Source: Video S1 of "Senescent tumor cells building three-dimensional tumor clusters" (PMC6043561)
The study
The authors grow a dense single layer of MDA-MB-231 cells, a human breast cancer line, from a small disk-shaped seeding. Some cells spontaneously become senescent: they stop dividing and spread into very large, very thin "fried egg" shapes, which look like holes in the layer. The authors film how these cells and their non-senescent neighbours behave, and build a computer model.

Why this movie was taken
It is part of the description of cell motility in the colony and follows non-senescent cells next to a senescent cell. Phase-contrast time-lapse of live, untreated cells, 4x or 10x objective; no fluorescent marker. Single panel. The coloured dots and lines (red, magenta, cyan, green) are added graphics, apparently marking individual tracked cells and their paths; the paper does not explain the colours. The printed clock runs from 0.0 to 8.6 h over 70 frames, about 7.5 min per frame. No scale bar in the movie.

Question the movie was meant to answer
How do non-senescent cells next to a senescent cell move over several hours, and where do they go relative to it?

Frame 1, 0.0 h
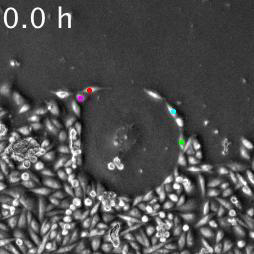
A single senescent MDA-MB-231 cell sits at the edge of the colony, flattened so thin that it shifts phase little more than bare dish does. What looks like a round hole is therefore probably its lamella, with the granular central patch marking its nucleus and surrounding organelles; three small refractile bodies, perhaps rounded cells or debris, lie over it. It spans many neighbour widths, consistent with a cell that has left the cycle but kept growing and spreading.

The non-senescent cells are small, thick spindles. This line is mesenchymal-like: its cells crawl by actin-driven protrusion and adhesion to the substrate, yet they do stick to one another, and sparse ones form pairs and small clusters (PMC8907270). The scattered bright round cells may be dividing, dying or loosely attached.

On the colony side, neighbours pack against the senescent cell but barely enter its area. On the free side, single-file spindles lie along its margin from both flanks, their long axes following the curve, leaving a gap between the two leading tips. Four rim cells are marked, two per flank. This alignment suggests the margin guides them, though one frame cannot show movement. The film will test whether they follow the rim, cross over or under the senescent cell, or leave for open substrate.

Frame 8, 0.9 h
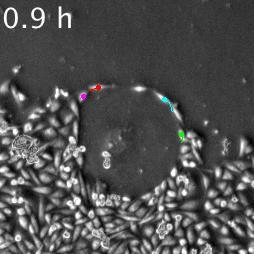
Non-senescent cells are crawling along the senescent cell's margin, away from the crowded colony and toward its free pole. The cyan-marked cell bends its path with the rim and travels about one body length. The green and red cells advance less, and the magenta cell barely moves. An unmarked leader on the cyan flank shortens, then lengthens again farther along, roughly halving the gap between the two files. Because the flanks move in opposite directions, neither stage drift nor rotation of the senescent cell explains this. The edge probably offers adhesion while the lamella resists entry; no marked cell has crossed it or left for open dish.

Just outside the magenta cell, a spindle rounds up by 0.1 h and becomes two bodies by 0.8 h, which fits mitosis, so non-senescent neighbours probably still cycle. The refractile bodies over the senescent cell shift and regroup, suggesting loose attachment on top.

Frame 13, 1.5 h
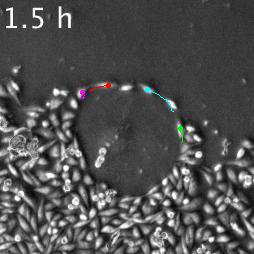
The two files of non-senescent cells have almost met at the senescent cell's free pole, each still crawling along the rim. The cyan cell covers about another body length in roughly 0.6 h, fastest at first and then slowing, with the unmarked leader ahead of it and a follower behind moving the same way. On the opposite flank the red cell's thin front barely advances while its body moves up toward it, as expected when a mesenchymal cell protrudes, grips, then pulls its rear forward. Only a narrow gap remains between it and the leader.

The green cell stretches along the margin and begins to pull clear of its cluster, so recruitment from the crowded side continues. The magenta cell shifts only slightly.

The senescent cell is not quite static: its margin below the magenta cell creeps outward by about a quarter of a neighbour's length, through slight spreading or because neighbours give way. The free-pole rim hardly shifts, so the neighbours are moving around it rather than being carried by it. No marked cell enters its lamella or leaves for bare dish, strengthening the case for edge guidance. Whether contact makes the leaders stop, reverse or pass is still open.

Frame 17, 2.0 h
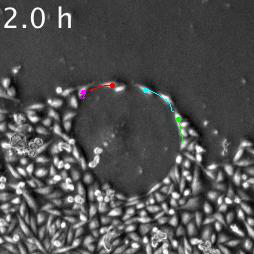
The two files have now met at the senescent cell's free pole, and the first contact has not made either leading cell turn back. The unmarked leader keeps crawling, most noticeably near the end, while the red cell inches toward it. By 2.0 h they overlap side by side, the leader on the inner side, nearer the senescent cell. They may be starting to squeeze past each other, though the dot hides their junction. In many mesenchymal cells contact inhibition retracts the front and redirects the cell; half an hour is too short to exclude that here.

Behind them, the cyan cell's body stalls while its thin front stays extended, so the leader pulls away from it. The follower closes up, and the green cell advances steadily with neighbours behind it. Each cell therefore seems to power its own stepwise crawl rather than being towed.

On the colony side, spindles form an end-to-end chain along the margin. None has clearly entered the lamella's interior, so the senescent edge probably still guides its neighbours.

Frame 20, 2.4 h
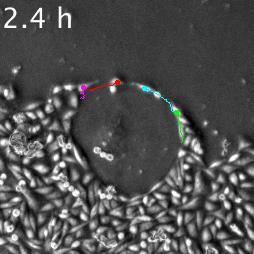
The red cell and the unmarked leader are squeezing past each other at the senescent cell's free pole. Both shorten into compact bodies and stand side by side by 2.2 h. By 2.4 h the red cell, on the outer side, is slightly ahead in its original direction, and the leader has slipped behind it on the inner side. Neither has turned back, so contact slows and reshapes them without yet repelling them. This probably reflects contacts loose enough to slide and partial loss of the front grip while they share a narrow track. The leader bulges over the senescent margin but does not move deeper, so whether it lies on, under or just beside the thin edge is unclear.

The magenta cell, nearly idle until now, shifts outward and extends a thin process along the rim toward the red cell. On the other flank the cyan cell stays stalled while its follower closes in and the green cell creeps forward, so the file is compressing as cells keep arriving.

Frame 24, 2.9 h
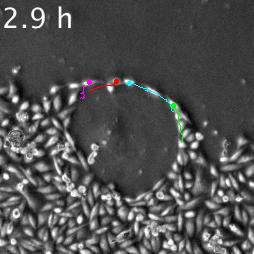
The jam at the senescent cell's free pole is tightening, as the cells behind start moving while those in front stay nearly still. The cyan cell, stalled before, crawls about one body length along the rim at a fairly steady pace and now almost touches the red cell. The red cell makes no net progress, slipping back slightly around 2.8 h and partly recovering. The unmarked leader creeps only a little farther on its inner side, so the two are passing very slowly. Crowding on a narrow adhesive track, or contact limiting protrusion, could each explain this. The magenta cell now moves along the rim toward them, with a neighbour close behind, while the green cell edges forward.

On the colony side, one long spindle on the margin resolves into two end to end. It did not round up, so these are probably overlapping cells sliding apart rather than daughters.

The senescent margin below the magenta cell keeps creeping outward, now by most of a neighbour's length since 0.0 h, so this sheet reshapes slowly while its neighbours crawl. Its interior stays unoccupied even as crowding grows. The refractile chain swings around on top, supporting loose attachment.

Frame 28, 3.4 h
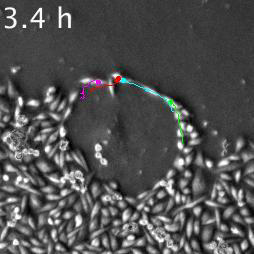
The jam at the senescent cell's free pole is starting to resolve, as its cells change shape rather than turn back. The leader pivots from along the rim to nearly perpendicular, stretching a tapered end toward the senescent interior. This is the first clear inward excursion, although it stays shallow, and phase contrast cannot show whether it lies over or under the lamella. The red cell is nearly still until about 3.2 h, then bulges outward and edges ahead as the cyan cell closes in. They are probably making room for each other on a narrow adhesive track.

The magenta cell keeps crawling toward them with its follower, whose thin link to the cell behind is gone by 3.1 h, suggesting independent traction rather than towing. The green cell moves only slightly.

On the colony side, a spindle on the margin abruptly contracts to a round body by 3.2 h, then begins to elongate. This is more like lost grip and respreading than division, as no daughters appear.

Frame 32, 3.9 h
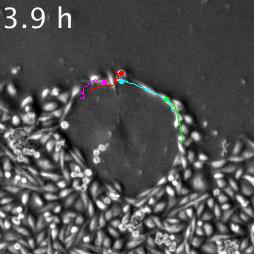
The crowded free pole is making room sideways: the red cell lifts off the single-file track into an outer position, while the cyan cell stays on the rim. The red cell shifts outward until about 3.6 h, then falls back a little and ends almost directly outside the cyan cell. It remains less than a body length from the margin, so this looks more like displacement by crowding than escape to bare dish, although active outward crawling could also explain it.

The leader stays crosswise but slides outward, so its inward excursion has partly reversed. Dipping into the senescent cell's area was therefore brief, consistent with a lamella that offers poor grip. The magenta cell closes in on the leader, and its follower rounds up at the end, for a reason still unclear. The green cell barely creeps.

On the colony side, the margin cell that had contracted and begun to elongate is a smooth ball again by 3.5 h and stays so. Lasting rounding favours mitotic entry over a passing loss of grip, although detachment is possible and no daughters are visible yet.

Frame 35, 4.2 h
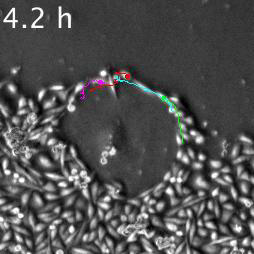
The contact between the opposing red and cyan cells ends in passing rather than reversal. They began level, and each has continued in its original direction: the red cell along the outer side, mostly early on, and then settling back toward the rim, while the cyan cell slips beneath it toward the leader. This return supports displacement by crowding over escape to open dish. The leader stays crosswise and stretches a thin end inward again, so the lamella probably hinders entry without fully blocking it.

The magenta cell edges back slightly as its follower elongates, overtakes it on the outside, then rounds up again. That rounding therefore looks like loose grip, not mitosis. Behind them, a round cell moves about two diameters up the margin, staying close to a shortening spindle's rear. It may be dragged, unlike the independent crawling seen earlier.

On the green flank, a compact cell climbs the inner margin while the green cell creeps forward. The senescent outline barely changes.

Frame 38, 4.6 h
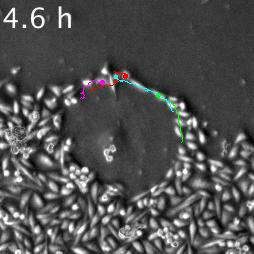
Traffic at the senescent cell's free pole has nearly stopped again, while cells behind keep arriving. The cyan and red cells barely shift after passing, and a spindle on the cyan flank now presses close to the red cell, so each new encounter probably blocks forward protrusion until someone yields. The green cell creeps on along the rim. Behind it, cells climb several abreast rather than in single file, and an outer rounded one elongates again, so this stream is widening.

The leader's inward end shortens, another shallow excursion that does not progress. The magenta cell's round follower respreads into a wedge pointing toward open dish, but its body stays beside the rim.

Lower on the magenta flank, the cell that has been round since 3.5 h becomes two equal round bodies at 4.4 h. Rounding for about 0.8 h followed by an equal split fits mitosis well, so neighbours touching the senescent cell still cycle. The spindle ahead separates and moves up the rim. The loose hold of a mitotic cell on its substrate would explain the earlier apparent dragging.

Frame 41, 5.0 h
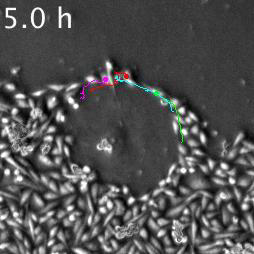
The senescent cell's free pole stays jammed while its colony-side neighbours keep feeding the rim. The red and cyan cells barely shift, but the magenta cell creeps up against the crosswise leader and the green cell inches forward from the other flank. The follower that had pointed toward open dish draws in line with the leader, their bodies now hard to separate. Its outward wedge was thus a reach rather than an escape.

Behind the magenta cell, spindles at the colony's outer edge turn and line up end to end toward the rim. One compacts before lengthening along the new axis, as if it releases its old grip and repolarizes. Either rim guidance or crowding from behind could align them.

The daughters on this flank swivel but stay together, and one begins to elongate, as expected after mitosis. They remain on the senescent border. Lower down, two cells lying end to end bunch into one compact mass by 5.0 h. No rounded parent came before them, so they are probably separate neighbours losing grip rather than daughters. The senescent interior still gains no crawling cells.

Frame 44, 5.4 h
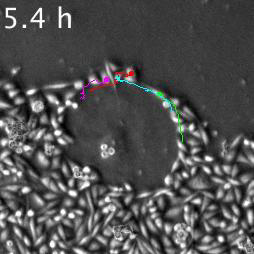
More cells now meet at the senescent cell's free pole than fit in file, and the green cell, which had been creeping forward, slips back slightly as the red cell edges toward it. Blocked protrusion with a small recoil of the body would explain this, but the setback is too short to call contact-induced reversal. The cyan and magenta cells barely move. The merged leader and follower become distinguishable again, as two bodies lying crosswise side by side. One sends a thin process inward, about a neighbour's length past the rim by 5.1 h, the deepest probe so far, before it fades.

Recruitment continues: outer-edge spindles stay aligned, the front one compacting as it nears the rim, while inner-margin cells climb behind the green cell.

On the magenta side of the colony margin, a spindle loses its lower reach, rounds by 5.1 h, then re-elongates beside its neighbour, probably by losing and regaining grip. The compact pair there separates along the edge, while the daughters stay together. Neither group makes headway into the senescent interior, supporting its lamella as poor ground for crawling.

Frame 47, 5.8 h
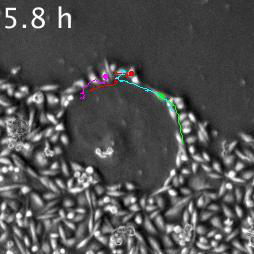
At the senescent cell's free pole, an encounter now redirects a marked neighbour for the first time. The cyan cell, stalled against the crosswise cells, shifts outward and partly back toward the red cell, mostly after 5.6 h. Contact inhibition could cause this, but so could squeezing in the jam, and the move is under a body length. The red cell holds still, the magenta cell shifts slightly outward, and the green cell slips back a little more. The leader's thin inward process is gone, another shallow probe of the lamella that failed to take hold.

Recruitment persists on the green flank. A rounded cell on the colony-side margin stretches along the rim by 5.5 h, lining up end to end with the spindle ahead. By 5.8 h that spindle has pulled clear up the rim and the recruit's front has become compact and moved forward, as expected from protrude-and-contract crawling. The follower gripping the senescent border rather than its interior supports edge guidance.

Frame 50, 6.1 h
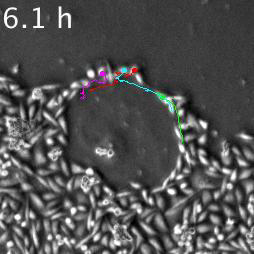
The jam at the senescent cell's free pole now bulges away from the senescent cell. The red cell gradually shifts outward while gaining a little ground in its original direction, the cyan cell drifts slightly outward, and the magenta cell slips outward and back. Because opposing cells share this outward component, crowding is the likelier cause, though active protrusion is possible; all stay within about a body length of the margin. The former follower, lately the outer of the two crosswise cells, lengthens back to the rim between the leader and the cyan cell by 6.0 h, again a return rather than an escape. A second cell behind the magenta cell rounds up by 6.1 h without dividing, so loss of grip is not peculiar to one cell. The green cell stays put.

Behind the green cell, the outer rank loosens: crossed spindles separate, and one compacts at the dish-facing edge. On the colony side, a rounded cell on the senescent margin stretches by 5.9 h, and by 6.1 h several slender spindles line the curve end to end. They are probably responding to the border as a guide while crawling in file. None enters the senescent interior.

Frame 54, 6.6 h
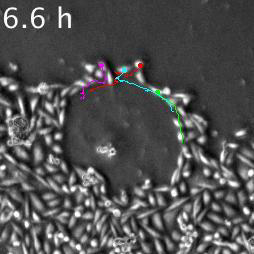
The jam at the senescent cell's free pole is loosening outward, and the space appears to let the other flank move again. The magenta cell shifts outward first, by about 6.4 h, then stops. The red cell follows after 6.4 h, continuing diagonally outward and onward, so a gap opens between it and the cyan cell, which stays put. The green cell, long stalled, then gains a short stretch of rim, mostly near the end. Release of crowding could explain this order, although independent crawling is equally possible. Both outward cells remain close to their neighbours, so this is not yet escape to open dish.

On the colony side, the end-to-end file breaks as one spindle thickens and draws up the margin while the cell behind stays back. It was thus probably a loose queue rather than an adherent chain. Nearby, a margin spindle rounds by 6.2 h, and the spindle beside it moves up against it, so the two together look two-lobed. Two neighbours pressed together explain this shape without division. They sit barely inside the border, and the senescent interior stays otherwise unoccupied by crawling cells.

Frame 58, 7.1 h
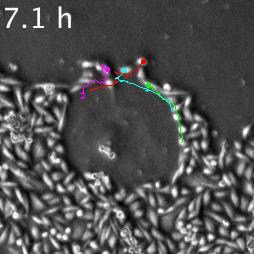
Neighbours keep crawling along the senescent cell's rim as space opens at its free pole. The green cell advances fairly steadily by more than half a body length, and compact cells on the inner margin close up behind it, so its earlier setback was a stall, not a lasting reversal. The red cell edges outward until about 6.9 h and then holds, while the cyan cell stays put. The magenta cell slips back toward the rim after 6.9 h, so its outward shift was not an escape. The crosswise cell, the leader or the former follower beside it, shortens into a compact body at the senescent border; rear retraction toward its inner grip would explain this. As it does, a faint line begins to extend from its base into the senescent cell by 7.1 h.

On the magenta flank of the colony, a short margin spindle stretches into a long, thin one hugging the curve, again fitting edge guidance.

Along the colony side, the shallow bulges into the senescent area flatten, and by 7.1 h the two-lobed body resolves into two cells lying end to end along the edge. Neighbours yielding or slight senescent spreading could both smooth this border.

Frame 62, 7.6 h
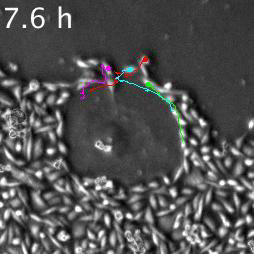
Non-senescent neighbours keep feeding the senescent cell's rim from the colony side, while the free pole is again nearly still. Below the green cell, a compact cell beside the margin elongates and slots in, so spindles line the curve end to end by 7.6 h. A small cell crawls steadily along the border toward them. Joining from outside and then turning along the edge fits contact guidance better than mere crowding.

At the free pole, the cyan cell gives up a little more ground toward the red cell, mostly by 7.4 h, then holds. The red, magenta and green cells barely shift.

The faint straight line at the base of the crosswise cell strengthens and lengthens toward the senescent centre, to a little over one neighbour length. It may be a long, thin process of that cell, now the deepest reach, or a lamellar ridge under tension; phase contrast cannot separate them. The cell's body stays at the border.

On the magenta flank, the long margin spindle shortens after 7.4 h, so lying along the edge is reversible.

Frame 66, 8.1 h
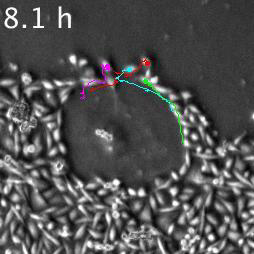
Recruitment along the senescent cell's rim still outpaces movement at its free pole. On the colony side, the small border cell keeps crawling and lengthens parallel to the margin, while the spindle ahead shortens as it moves up. A cell behind rounds by 7.9 h yet edges the same way, and another spindle lies along the curve by 8.1 h, so the rim keeps capturing neighbours.

On the green flank, an outer rounded cell advances about a body length, mostly between 7.8 and 7.9 h, then stops beside the green cell. That burst fits sudden rear release after a stall. The green cell creeps forward; the red cell slips slightly back toward the rim, and the cyan and magenta cells barely move.

Outside the magenta cell, two spindles contract into round bodies near open dish without leaving. Since two cells were already there, lost grip fits better than division.

The faint line into the senescent cell sharpens by about 7.9 h, then dims slightly but persists. No cell body follows it inward.

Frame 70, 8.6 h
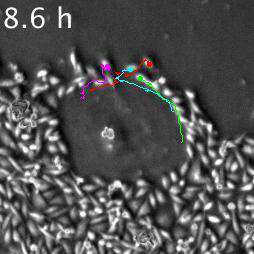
The senescent cell still draws neighbours around its edge, while those at its free pole barely move. A spindle that stood crosswise between the red and green cells leaves that gap by 8.2 h, probably by drawing back to the rim. The green cell then takes another short step along the margin; the red cell edges slightly onward, and the cyan and magenta cells stay put.

On the colony side, the small border cell rounds and slips back from the margin. A curved spindle behind it contracts by 8.2 h, stands across the edge by 8.4 h, and passes it. A place on the rim is therefore probably held by individual grip.

Near the magenta flank, spindles shorten and turn oblique to the border, so alignment remains reversible. One round cell facing open dish respreads into an outward-pointing spindle by 8.5 h, supporting lost grip over division, but it stays close by.

The faint line dims and tilts, so its identity remains unresolved. Over 8.6 h, neighbours followed the rim, slowed and passed one another; none of the marked cells crossed the senescent interior or left for open dish. That favours edge guidance, with crowding shaping the free pole.

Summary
The senescent MDA-MB-231 cell is a broad, thin sheet at the colony edge, and its smaller spindle neighbours crawl along its margin. At 0.0 h, two files from opposite flanks leave the free pole open. By 1.5 h they have nearly met there, and by 2.0 h they overlap. The leading cells then slow, change shape and squeeze past each other (2.0–4.2 h), so each crawls on its own and contacts are loose enough to slide. Arriving cells jam the free pole, which bulges outward from about 5.8 to 6.6 h. The cyan cell gives back some ground, while the green cell resumes its advance by 7.1 h. By 8.6 h the sparse single file is an arc several cells deep in places, still fed from the colony.

Neighbours round and respread repeatedly. Two of them stay round for most of an hour and then split into equal bodies (0.1–0.8 h and 3.5–4.4 h), which fits mitosis; the second pair stays on the senescent border. The interior gains no spread neighbours; refractile bodies shift over it and end close to its granular centre. In the companion Video S2, newly divided pairs detach and travel to such a centre, so these bodies may be earlier arrivals, though none is seen arriving here. The edge probably offers usable guidance while the lamella resists entry, but no molecule is seen.

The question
The non-senescent neighbours mainly travel around the senescent cell, along its outer edge, stopping and starting and sometimes backing up. The 0.0 and 2.9 h frames show the files closing around the free pole. The tracks at 4.6 h show the red and cyan cells past each other, and 6.6 and 8.6 h show crowding outward with the green cell still following the rim. No marked cell crosses the interior or leaves the group, though the red cell ends outside the original rim path.

The movie answers clearly where these cells go, but only partly how they generally move: it shows four tracks around one senescent cell. In a later study of 60 cases in this line, one or a few cells circled senescent cells steadily with few reversals, and modelling put their adhesion to the senescent cell well below that between normal cells (PMC8907270). The stalls here may therefore come from crowding. The movie does not establish why cells follow the edge.

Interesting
1. Opposing cells pass rather than turn back (2.0–4.2 h), but the cyan cell later retreats (5.4–7.6 h). Contact inhibition may be weak and depend on crowding. Passing is clear; the cause is uncertain. Membrane-labelled cells on adhesive lines of varied width, at controlled density, would test this.

2. The senescent border is not fixed. It moves outward on the magenta flank by about one neighbour length, nearly all by 4.2 h, while the colony-side border ends nearer the free pole. The cell may spread or migrate, or neighbours may push or cover its edge. I am fairly sure of the shift, not its cause. A membrane label in the senescent cell, with traction-force imaging, would distinguish these.

3. Inward probes stay shallow. One reaches about a neighbour's length at 5.1 h and fades; a faint line then grows inward from the crosswise cell from about 7.1 h, is sharpest near 7.9 h and reaches a little over one neighbour length. It could be a long process or a lamellar ridge under tension; confidence is low. Two-colour membrane labelling with confocal or TIRF would identify it, and laser cutting would test tension.

